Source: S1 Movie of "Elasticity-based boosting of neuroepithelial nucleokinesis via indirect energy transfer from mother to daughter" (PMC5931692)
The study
The authors use live imaging, mechanical experiments and computer simulation to ask how neural progenitor cells, which are elongated and densely packed in the wall of the embryonic mouse brain, move their nuclei and cell bodies along the axis between the apical (inner) and basal (outer) surfaces, and how neighbouring cells' movements are coordinated.

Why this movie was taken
It is an introductory example of one sparsely labelled progenitor in a slice culture of the mid-embryonic (about E13) mouse cerebral wall, with no drug or mechanical treatment described. Plasmids were introduced by in utero electroporation: LynN-EGFP marks the plasma membrane (called green in the paper, more cyan in these frames) and H2B-RFP marks the nucleus or chromosomes (magenta). Other labelled cells may enter the field. Single panel; the printed clock runs from 000 to 440 min over 90 frames, so about 5 min per frame. No scale bar is seen in the frames checked, and the movie's orientation is not stated.

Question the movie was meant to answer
How do the position of the nucleus and the shape of a single labelled progenitor change over several hours?

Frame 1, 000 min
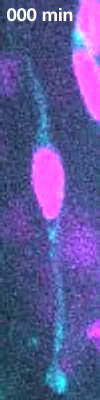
The cell is a neural progenitor in the wall of the embryonic mouse brain, a pseudostratified epithelium in which each slender cell keeps a process toward the ventricle (apical) and another toward the outer (basal) side while its nucleus shuttles between them. In other work, nuclei replicate DNA basally, return apically in G2, divide at the apical surface and move basally again in G1. Apical return is generally attributed to microtubule motors, actomyosin or both, depending on tissue, whereas basal movement may be partly passive, driven by crowding. Sparse labelling lets one cell be followed among its packed, mostly unlabelled neighbours, to ask how nuclear position and cell shape change together.

The progenitor is now in interphase: H2B-RFP fills a smooth, elongated nucleus with no condensed chromosomes or rounded soma, though the signal is too saturated to read chromatin texture. The nucleus lies well away from either visible end and occupies nearly the full width of the cell body, as expected if neighbours squeeze it along the cell axis. LynN-EGFP traces a thin process on each side. One ends in a bright swelling, probably the apical endfoot; the other fades out and is probably the basal process. One frame cannot distinguish G1, S or G2, or show which way the nucleus is heading.

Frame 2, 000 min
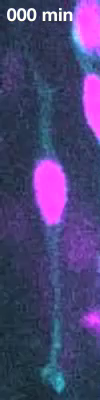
The progenitor's nucleus has shifted slightly toward the presumed apical endfoot, perhaps an early step of apical migration, though one small displacement could also be a back-and-forth fluctuation. The endfoot stays nearly in place while the nucleus comes closer to it, so drift of the whole slice does not easily explain the change. The nucleus's trailing end advanced more than its leading end, leaving it a little shorter, with a broad rear and a tapered front. That shape suggests a deformable nucleus being wedged into the narrower process ahead, but it cannot separate pulling by motors in front from actomyosin squeezing or neighbour pressure behind.

Neighbouring labelled nuclei do not move as one. A bright nucleus lying more basally shifts apically, by more than this one does, while a small labelled nucleus nearer the endfoot shifts basally and a dim one between them hardly moves. Local tissue movement may still contribute, but each nucleus seems to follow its own path. H2B-RFP still shows an interphase nucleus. The fainter processes need not mean lost membrane, since LynN-EGFP is dimmer overall. The clock still reads 000, so no speed can be given.

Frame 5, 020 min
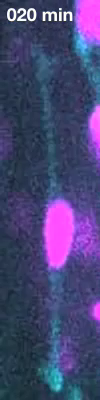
The progenitor is now moving its nucleus steadily toward the presumed apical endfoot. The nucleus advances by over half its own length in about 15 to 20 minutes without reversing, so a random fluctuation looks unlikely. The endfoot stays put while the gap ahead shortens, and neighbouring nuclei do not all follow: one also moves apically, but others hold nearly still or shift the other way. This makes tissue drift a poor explanation for the movement.

Sustained apical travel fits G2, as known from other work, but the saturated H2B-RFP shows only an uncondensed interphase nucleus and cannot confirm it.

The nucleus becomes clearly slimmer and longer around 10 min, during its largest step, and has recovered most of its width by 20 min. It probably deforms for a moment while squeezing between packed neighbours rather than narrowing for good. Behind it, LynN-EGFP traces a lengthening thin process that narrows from a short tapered cone, as the soma closes down after the nucleus passes. Actomyosin squeezing from behind could do this, but so could motor-driven pulling with passive collapse of the rear.

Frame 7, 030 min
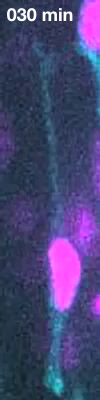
The progenitor keeps driving its nucleus toward the presumed apical endfoot, with no pause or reversal. The later step is more than twice the earlier one, so the advance comes in unequal bursts. Nearby nuclei on both sides barely move while this one slides past them, which points to a force acting on this cell rather than tissue flow. The endfoot also holds still, and the process ahead loses roughly 40% of its length.

The nucleus keeps both its length and its greatest width but becomes lopsided, bulging on one flank and tapering in front. Unlabelled neighbours probably confine it unevenly. The shortening apical process looks stouter and brighter with LynN-EGFP, perhaps because cytoplasm and membrane are crowded ahead of the nucleus. Behind, the basal process lengthens while its far end stays put, so the cell remains stretched across the wall. Pulling and rear squeezing both remain possible, and H2B-RFP shows no sign of mitosis yet.

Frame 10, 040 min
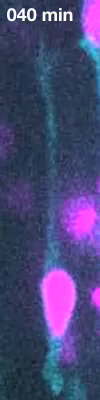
The progenitor carries its nucleus closer to the presumed apical endfoot in a stop-and-go way. The nucleus first stalls and shortens: its front recoils slightly while its rear creeps forward. It then jumps by about a third of its length within roughly one frame interval and slows again. Pauses during apical travel are also known from other imaging of the mouse cerebral wall at this age (PMC11659106). A brief loss of forward pull or resistance from crowded neighbours could explain the stall, followed by renewed pulling or rear squeezing.

During the jump the nucleus lengthens again into a teardrop, blunt behind and tapered in front, consistent with wedging into the narrower apical process. LynN-EGFP marks a broad cone behind it that then narrows, so the soma closes after the nucleus passes, which fits either active constriction or passive collapse. The endfoot stays in place, and nearby nuclei hold still or drift slightly basally, arguing against tissue flow. H2B-RFP still shows an interphase nucleus, with no mitotic rounding.

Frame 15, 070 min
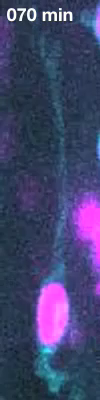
The progenitor's nucleus has slowed to a crawl as it nears the presumed apical endfoot, advancing about one-sixth of its length in roughly 25 to 30 minutes without reversing. The earlier jump covered twice that distance in about one frame interval, so the fast phase seems to have ended, perhaps because drive has weakened or because crowding resists the nucleus more strongly here.

The nucleus loses its teardrop taper and becomes a slightly shorter, blunt-fronted ellipsoid, suggesting that it has opened the narrow process ahead. LynN-EGFP shows that process shortening and bending into a hook while the endfoot stays put. The bend hints at slack or compression, which fits pushing from behind better than a taut pull, but neighbours pushing sideways could also cause it. The basal process stays long and bows gently, while a faint nucleus beside the apical process shifts slightly basally, so bulk tissue flow remains unlikely. H2B-RFP still shows no mitotic rounding.

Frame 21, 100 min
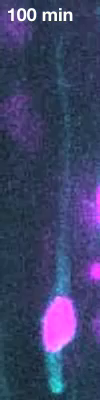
The progenitor has almost stopped moving its nucleus apically and is reshaping around it. Between 70 and 90 min the nucleus tilts and its front edges toward the presumed endfoot; by 100 min the front has recoiled slightly. The rear keeps most of its advance, about one-fifth of a nuclear length, so the nucleus ends shorter and slightly plumper. Resistance ahead or reduced squeezing could explain this; H2B-RFP still shows no mitotic rounding or condensed chromosomes.

The hooked apical process persists to 90 min, then straightens within about one frame as the nuclear front swings over the nearly fixed endfoot. The gap barely closes, so the cell probably took up slack or was freed from a sideways-pressing neighbour. This weakens the hook as evidence for pushing from behind. LynN-EGFP shows the cone behind the nucleus becoming a stouter column, so the soma has not fully closed there. Dim neighbouring nuclei appear to shift basally, again arguing against bulk apical flow.

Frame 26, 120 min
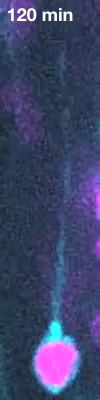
The progenitor completes its nucleus's apical journey and begins to round up at the presumed apical surface, so the near-stop at 100 min was a pause rather than an end point. From 100 to 110 min the nuclear front advances by about half a nuclear length, lengthening and slimming the nucleus as it enters the apical process. The front then halts against the nearly fixed endfoot while the rear catches up, leaving the nucleus about one-third shorter and wider by 120 min.

LynN-EGFP now outlines a broad soma around the nucleus and a bright basal knob tapering into a thinner, still attached process. Membrane and cytoplasm probably collect there as the rear closes; the flattened nuclear rear would fit actomyosin squeezing, but does not prove it. The rounding probably marks mitotic entry, though compression against the surface could contribute and saturated H2B-RFP resolves no condensed chromosomes. A bright neighbouring nucleus shifts basally meanwhile, again arguing against bulk flow.

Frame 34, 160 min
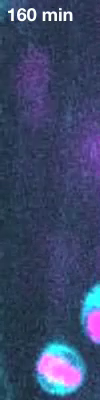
The progenitor has entered mitosis, confirming that the rounding at 120 min marked mitotic entry. Around 130 min its H2B-RFP mass is still round but shows a dark gap, perhaps a prometaphase chromosome ring or a nucleolus. By 140 min it is lumpy and separated from the membrane by cytoplasm, so the nuclear envelope has probably broken down. By 160 min the chromosomes form a compact oblique bar, probably a metaphase plate viewed edge-on. Its tilt need not set the final division plane, because spindles can still rotate.

LynN-EGFP shows the basal knob merging into a nearly spherical soma, probably through cortical tension and swelling. The basal process fades from its far part toward the soma and is lost from view by 160 min. Progenitors in other work often keep an extremely thin basal process through mitosis, so this may be thinning or loss of focus rather than retraction.

Two dim neighbouring nuclei move basally while this cell stays at the presumed apical surface, consistent with independent nuclear traffic.

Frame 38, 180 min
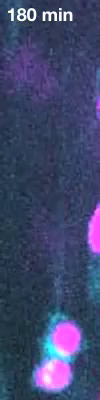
The progenitor divides at the presumed apical surface. H2B-RFP stays in an oblique plate into the 170 min readings, then within about one frame separates into two masses as LynN-EGFP outlines a waisted cell, indicating anaphase and furrowing. The chromosomes part roughly perpendicular to the plate, so late spindle rotation was small here. One daughter lies more basally, making the division look oblique, although this view cannot establish the true 3D angle or either daughter's fate.

By 180 min both chromatin masses are round, consistent with decondensation and nuclear reassembly. The daughters remain adjacent and become more nearly stacked along the apicobasal axis; abscission cannot be resolved. A faint LynN-EGFP thread reappears basal to the pair, favouring a thinned, retained process over complete retraction, though regrowth remains possible and its inheritor is unclear.

A bright neighbour slides basally, fastest near 170 min, elongating as it enters the membrane-filled space ahead and leaves an apical process behind. This extends the evidence for opposing nuclear traffic, but cannot separate active movement from passive displacement.

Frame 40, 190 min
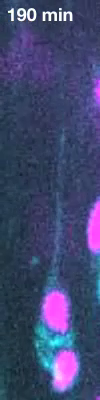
The progenitor's two daughters now part ways: the more basal one starts moving its nucleus basally, probably at the start of G1, while its sister stays at the presumed apical surface. The leading nucleus advances by roughly two-thirds of its length in 5 to 10 minutes and changes from round to elongated, as expected when it enters a confined path. The sister nucleus shifts sideways and elongates, but its apical edge hardly moves. A nearby labelled nucleus is also nearly still, so tissue flow is unlikely.

LynN-EGFP reveals a long basal thread joining a cone at the leading daughter's tip, so this daughter appears to have inherited the process. Its appearance over several nuclear lengths within about one frame makes regrowth unlikely and favours a retained process refilling or returning to focus. Behind the nucleus, patchy membrane extends apically beside the sister, perhaps as a forming apical process.

Active transport or a push from crowded apical neighbours could drive this departure.

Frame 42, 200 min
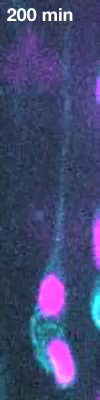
The more basal daughter keeps moving its nucleus basally, gaining about 40% of a nuclear length in roughly 10 minutes. The nucleus moves like an inchworm: its rear first catches up, making it shorter and wider, then its front surges ahead and it slims again. LynN-EGFP shows a longer cone ahead, probably where soma contents widen the narrow basal process. That process is now traceable much farther basally, strengthening the case that it was retained through mitosis.

The sister nucleus also elongates and tilts, its basal tip gaining about a quarter of a length and its apical end less. It may be starting to follow, or may be reshaped by crowding. Beside it, the patchy membrane thins into a curved strand, probably the leading daughter's apical process stretching as its nucleus departs.

A bright neighbouring nucleus shifts apically meanwhile, so bulk flow is unlikely. This exchange would fit displacement by crowding, but active transport remains possible.

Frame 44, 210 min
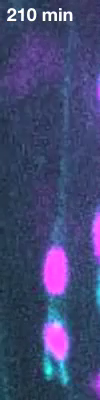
Both daughters are now moving basally, which settles the earlier doubt about whether the sister was only being reshaped by crowding. The leading nucleus advances steadily by a little over half its length in roughly 10 minutes and slims, with front and rear both advancing, so the inchworm pattern is less obvious. The sister nucleus first tilts further, then swings part of the way back toward the apicobasal axis as it leaves the apical surface. Its rear gains nearly twice as much as its front, so it ends markedly shorter.

LynN-EGFP now shows two separate apical strands with bright ends near the surface left behind. One tapers from the sister; the other runs past her and probably belongs to the leading daughter. Each daughter thus seems to remain attached apically. The sister's blunt basal membrane narrows into a column toward the leading daughter, perhaps a new basal process, although overlap with her sibling's trailing process is possible.

Neighbouring nuclei shift much less, arguing against tissue flow. A labelled nucleus appears near the vacated apical zone, compatible with crowding-driven exchange, but active transport remains possible.

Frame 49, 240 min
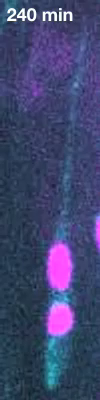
The two daughters now differ in pace: the leading nucleus pauses while its sister keeps moving basally and closes on it. The leader keeps its length, slips back slightly, then regains a little ground by 240 min. The sister's rear advances by about 70% of a nuclear length and speeds up after 220 min; its front gains less, so the nucleus becomes shorter and rounder and the gap between them roughly halves. Its flattened rear and tapered front around 230 min would fit a push from behind by crowded apical neighbours or actomyosin, while the paused sibling may resist it in front; the shape alone cannot decide.

LynN-EGFP shows the two apical strands converging into one stout column, probably both daughters' apical processes overlapping or bundled. Its tip hardly moves as it lengthens, so apical attachment seems to persist. The leader's basal process tilts as dim neighbouring nuclei shift the same way, suggesting sideways tissue shear rather than steering.

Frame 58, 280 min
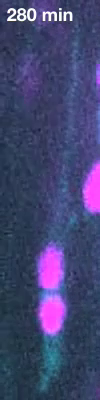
Both daughters have largely stalled after their early G1 departure, and their nuclei become nearly stacked end to end. The sister's front creeps basally while its rear stays about where it was at 240 min, so the round nucleus lengthens by about a fifth and the gap narrows by roughly 40%. This probably reflects relaxation of the earlier compression, or wedging into the space ahead, with little further drive from behind. Around 260 min both nuclei shift basally together and then slip back, so that is not net progress.

The leader holds its position and shortens slightly. The approaching sister has not visibly pushed it onward, although limited contact or resistance ahead could explain that.

LynN-EGFP still shows an apical column whose tip barely moves; from about 260 min it bends near that tip and stays bent, which may mean slack or sideways pressure. The leader's basal process becomes blurred and faint, probably through defocus. A bright neighbouring nucleus meanwhile advances basally by about one nuclear length, so the stall is local rather than tissue-wide.

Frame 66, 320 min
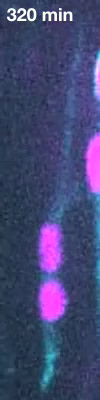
Both daughters resume basal migration, so the stall at 280 min was a pause, but they now creep. After a slight slip back, both nuclei advance mainly after 300 min. By 320 min the leader gains nearly half a nuclear length and its sister nearly 40%, far slower than their early departure.

The leader's front gains more than its rear, so its nucleus becomes longer and slimmer, as expected if it wedges into the narrow basal process. The sister stays close behind without closing the small gap, which may mean shared drive or pushing through intervening cytoplasm, but contact is unproven.

LynN-EGFP shows the apical column changing from a broad cone to a thin strand between about 300 and 320 min while its tip stays put. The trailing cytoplasm has probably drained or been squeezed basally, by active constriction or passive narrowing between neighbours.

Neighbouring nuclei also shift basally, so shared tissue deformation could contribute, although the fixed tip argues against whole-slice drift.

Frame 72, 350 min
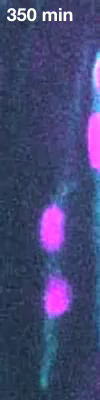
The leading daughter resumes basal migration and pulls away from her sister, so the close spacing seen at 320 min does not reflect a lasting shared drive. The leader creeps until about 340 min, then speeds up, gaining roughly 40% of a nuclear length overall, while the sister's nucleus advances by less than a tenth and the gap between them widens about two and a half times. Because the leader is fastest when her sister is farthest behind, a direct push from the sister's nucleus looks unlikely; the leader's own transport or pressure from unlabelled neighbours remains possible.

The leader's nucleus changes from a blunt column to a slightly wider oval, probably as local confinement eases. LynN-EGFP faintly bridges the widening gap, consistent with the leader's trailing process, the sister's basal process, or both.

The apical strand straightens with its tip nearly fixed. One neighbouring nucleus moves basally by a similar distance while another basal to it hardly moves, so local tissue deformation may contribute but uniform drift does not fit.

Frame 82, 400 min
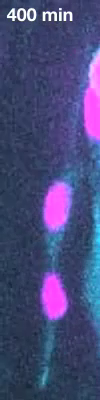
The leading daughter keeps migrating basally in bursts rather than at a steady pace. Its nucleus edges forward by 360 min, holds or slips slightly until 390 min, then gains nearly 40% of its length by 400 min, ending nearly half a nuclear length ahead. It tilts to line up with the slanting basal process, whose LynN-EGFP cone lies just ahead, consistent with the process guiding its path.

The sister makes almost no net progress and slips back slightly at the end, so the gap widens mainly after 390 min. This again argues against her nucleus pushing the leader. Her nucleus lengthens and tapers basally, perhaps as local confinement changes. LynN-EGFP narrows behind the departing leader, while the sister's apical strand thins with its tip fixed, so attachment appears to persist.

A bright neighbouring nucleus also advances basally by about half its length, but mostly earlier, so shared drift does not explain the leader's late burst. Active transport or pressure from unlabelled neighbours remains possible.

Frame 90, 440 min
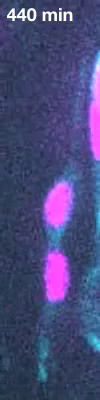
The sister now takes her turn: her nucleus makes a late basal burst while the leader nearly stalls. The sister gains about 40% of a nuclear length, almost all between 400 and 420 min, then stops. Her nucleus slims to a narrow column during the move and becomes a broader oval afterwards, consistent with squeezing through a tight passage. The leader tilts, edges basally, then slips back, so the gap shrinks by nearly half without her being visibly pushed on.

Beside the sister, a LynN-EGFP-outlined soma without evident H2B-RFP bulges apically during her burst. This opposing movement would fit crowding-driven displacement, but her own motors or actomyosin could also act.

LynN-EGFP shows her apical strand becoming patchy, probably through thinning or focus, with its tip nearly fixed. By the end, neither daughter has visibly returned apically or divided: the original progenitor's apical trip and division have given way to two basal migrations, intermittent and often out of step.

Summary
Neural progenitors stay stretched across the crowded brain wall while their nuclei travel between its surfaces. From 0 to about 120 min, the progenitor carried its nucleus to the presumed apical surface in a stop-and-go way, covering nearly two nuclear lengths in the first 70 min. The nucleus deformed as the process shortened ahead and lengthened behind. The cell then rounded, formed a probable metaphase plate by 160 min and divided by 180 min. The more basal daughter, apparently inheriting the mother's retained basal process, departed by 190 min; her sister followed by 210 min. Both moved quickly at first. The leader then paused from about 210 min and her sister from about 240 min, until both resumed near 300 min and advanced in bursts, often out of step. By about 400 min the leader was within a third of the mother's nuclear length of the starting level, and she gained little more by 440 min. A nearly fixed apical tip suggests continued attachment. Motors, actomyosin and pressure from neighbours probably contribute, but their shares remain unresolved.

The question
The movie answers clearly for this one cell. Its nucleus moves apically (0–120 min), divides at the apical surface (about 170–180 min), and gives rise to two nuclei that move basally (190–440 min). The cell changes from bipolar and slender (000, 070) to rounded (120–160), then to two elongated daughters (280, 440). The apical trip is about three times faster than the leader's return averaged over 260 min.

It answers only partly for the daughters' full shapes, because their processes overlap and fade, and apical polarity is inferred from the endfoot and mitosis. It does not reveal force sources or neighbour coordination, and one division cannot show what is typical.

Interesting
1. The daughters departed fast soon after division, then stalled. Neighbours compressed by mitotic rounding might recoil and push them basally. This is a guess; motors could act instead. Tests: measure tissue recoil after laser cuts, and inhibit myosin or microtubule motors selectively in the daughters or their neighbours.

2. The daughter with the apparent inherited basal process left first and stayed ahead. In other work on the mouse cerebral wall, the process-inheriting daughter likewise moves its nucleus faster and more directly than its sister, and losing basal processes impairs basal migration (PMC4309187). Here her more basal birth position may also give a head start. Inheritance is fairly convincing; the cause of her lead in this pair is uncertain. Tests: 3D imaging of many sibling pairs, and severing the process at division, with fate markers afterwards.

3. The apical process hooked at 70–90 min, then straightened by 100 min while the endfoot stayed nearly fixed. This could mean compressive slack, or sideways pressure from neighbours. The bend is clear, its cause is not. Tests: label neighbours densely, use a tension sensor, and ablate behind or beside the nucleus.

